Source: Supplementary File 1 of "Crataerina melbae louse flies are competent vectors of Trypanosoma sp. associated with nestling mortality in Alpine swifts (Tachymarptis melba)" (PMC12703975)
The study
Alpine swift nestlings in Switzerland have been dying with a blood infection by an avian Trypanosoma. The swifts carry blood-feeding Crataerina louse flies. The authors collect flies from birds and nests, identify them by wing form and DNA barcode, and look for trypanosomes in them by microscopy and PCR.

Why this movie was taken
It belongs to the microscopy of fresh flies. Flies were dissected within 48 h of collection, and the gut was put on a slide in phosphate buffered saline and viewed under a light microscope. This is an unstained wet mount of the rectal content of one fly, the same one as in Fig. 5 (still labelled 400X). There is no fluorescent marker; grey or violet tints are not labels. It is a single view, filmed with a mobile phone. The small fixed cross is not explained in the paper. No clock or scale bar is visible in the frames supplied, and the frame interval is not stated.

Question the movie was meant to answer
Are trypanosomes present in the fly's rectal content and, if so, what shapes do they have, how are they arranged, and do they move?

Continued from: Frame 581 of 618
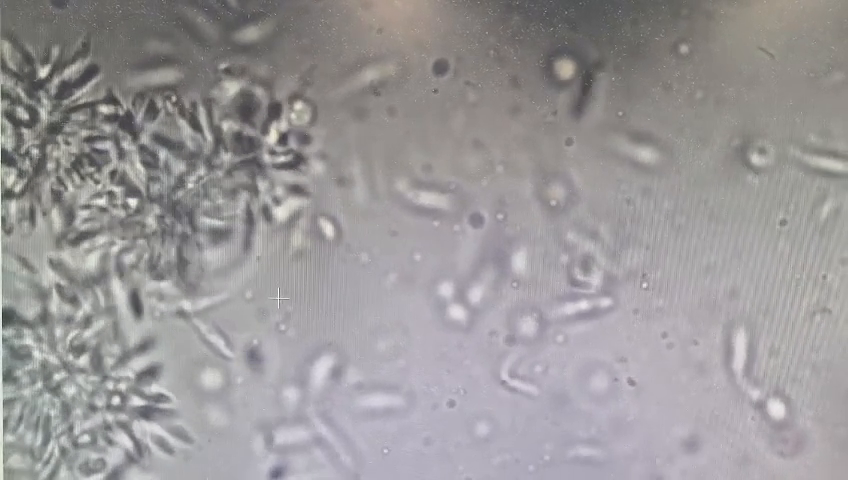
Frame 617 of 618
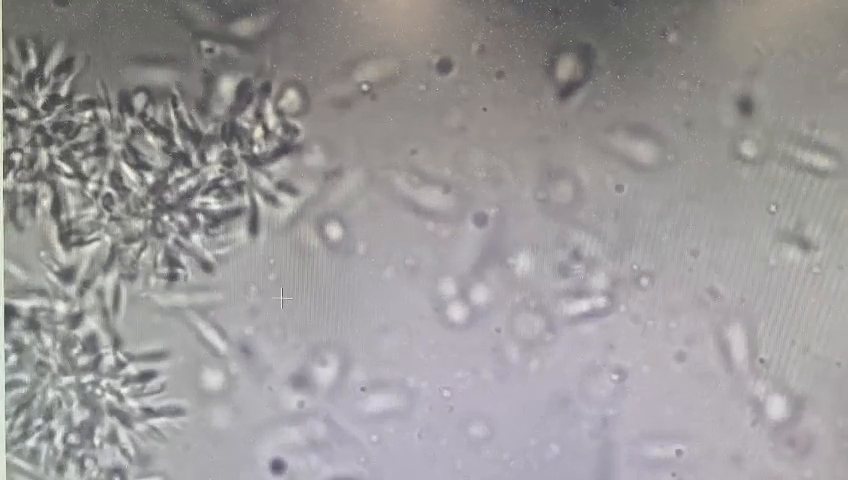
The parasites end the movie still held in rosettes or flexing singly, but the clump has not stayed put: over the movie it has drifted, rosettes together, by one to two cell lengths past nearly still single cells. The slender hooked cell foreshortens, re-extends as an S, straightens, then shrinks to a spot while nearby broad spindles remain clear, so it probably turned end-on or swam out of depth. This fits a travelling flagellar wave, although no flagellum is resolved.

The oval body beside the clump lengthens, bends and becomes compact almost in place, so it is probably a live, separate cell; whether it was shed remains unknown. The narrow dark cell reaches the refractile globe and stays against it. The linked bodies briefly align end to end, then bend at their junction, suggesting a flexible connection.

As focus returns to the clump, spindles again radiate around the central and lower cores, and the basal spindle keeps its angle. In the sheep-ked trypanosome, rosettes stay joined by flagellar contacts even after breaking from the gut wall (PMC8935851), which would fit this drifting clump. Shape and movement cannot separate this bird trypanosome from an insect-only trypanosomatid; that needs DNA.

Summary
The rectum of this louse fly holds living, trypanosome-like flagellates in two arrangements: rosettes and single cells. From frame 1 the clump is dense. Focusing through it (frames 51–207, and again at 401, 467 and 617) shows joined, three-dimensional balls of spindles radiating from crowded cores. They persist to the end with no unambiguous shedding, although an oval body comes clear of the margin around frame 577. The clump is not fixed in place: it drifts steadily, rosettes together, by one to two cell lengths past nearly still single cells. Single cells lie around it from frame 1, and some of the same ones sharpen again at frames 207–243. Slender cells bend and reorient by frame 19, change shape just off the clump around frames 101–145, travel in different directions around frames 205–445, and fold into a hook and then an S around frames 581–597. Broad spindles mostly hold still. One linked body tilts by frame 205 and pivots on its partner, especially after frame 347. Flagellar beating probably drives these movements, while adhesion or incomplete division could hold the rosettes. In a bird trypanosome grown in mosquitoes, hindgut parasites form rosettes first and free epimastigotes later, and swallowed infected guts infect birds (PMC8539158); neither step is shown here. The frame interval is unknown, and the recorded picture renews only about every four frames, so speeds and beat rates cannot be given.

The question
The movie answers this partly. Abundant live flagellates consistent with trypanosomes are present, but identity needs DNA, because insect-only trypanosomatids can look similar. Shapes include broad spindles and slender, sinuous cells (frame 1); rounded profiles may be spindles seen end-on, rounded parasites or fly cells. Arrangement is clear: rosettes (frames 207, 401, 467, 617) plus scattered single and linked cells. Motility is clear across frames: bending by 19, travel in differing directions while neighbours stay put (205–445), and hook-to-S bending (581–597). Kinetoplast position is unresolved, so epimastigotes and metacyclics cannot be assigned. A trailing thread in frame 1 is probably a flagellum; no beat is resolved.

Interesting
1. The rosette clump moves as one body past nearly stationary single cells through most of the movie (compare frames 159, 401 and 617), and its outlying spindle goes with it. The cells are therefore probably bound to one another rather than to the glass. Sheep-ked trypanosomes keep their flagellar contacts when a rosette breaks from the gut wall (PMC8935851); whether these came off the rectal cuticle is unknown. Confidence is high for the shared movement, moderate for the binding. Electron microscopy of intact rectum could show wall attachment and whether flagella form the junctions.

2. Slender cells swim while most broad spindles stay still. In that mosquito-borne bird trypanosome, rosette cells are broader with a flagellum averaging 1.6 µm, and free epimastigotes are slimmer with one of about 8 µm (PMC8539158), so the split could separate a dispersing stage from an attached one. Settling or poor health could also explain it. Confidence is high for the difference, low for the cause. Tracking with a viability dye, then DNA staining of the kinetoplast and nucleus, would test it.

3. Two linked bodies stay together from about frame 205 to the end and bend at a flexible junction. Late division or adhesion is possible; confidence in a persistent link is moderate. Longer timed recording, with DNA and flagellar staining, could distinguish these.

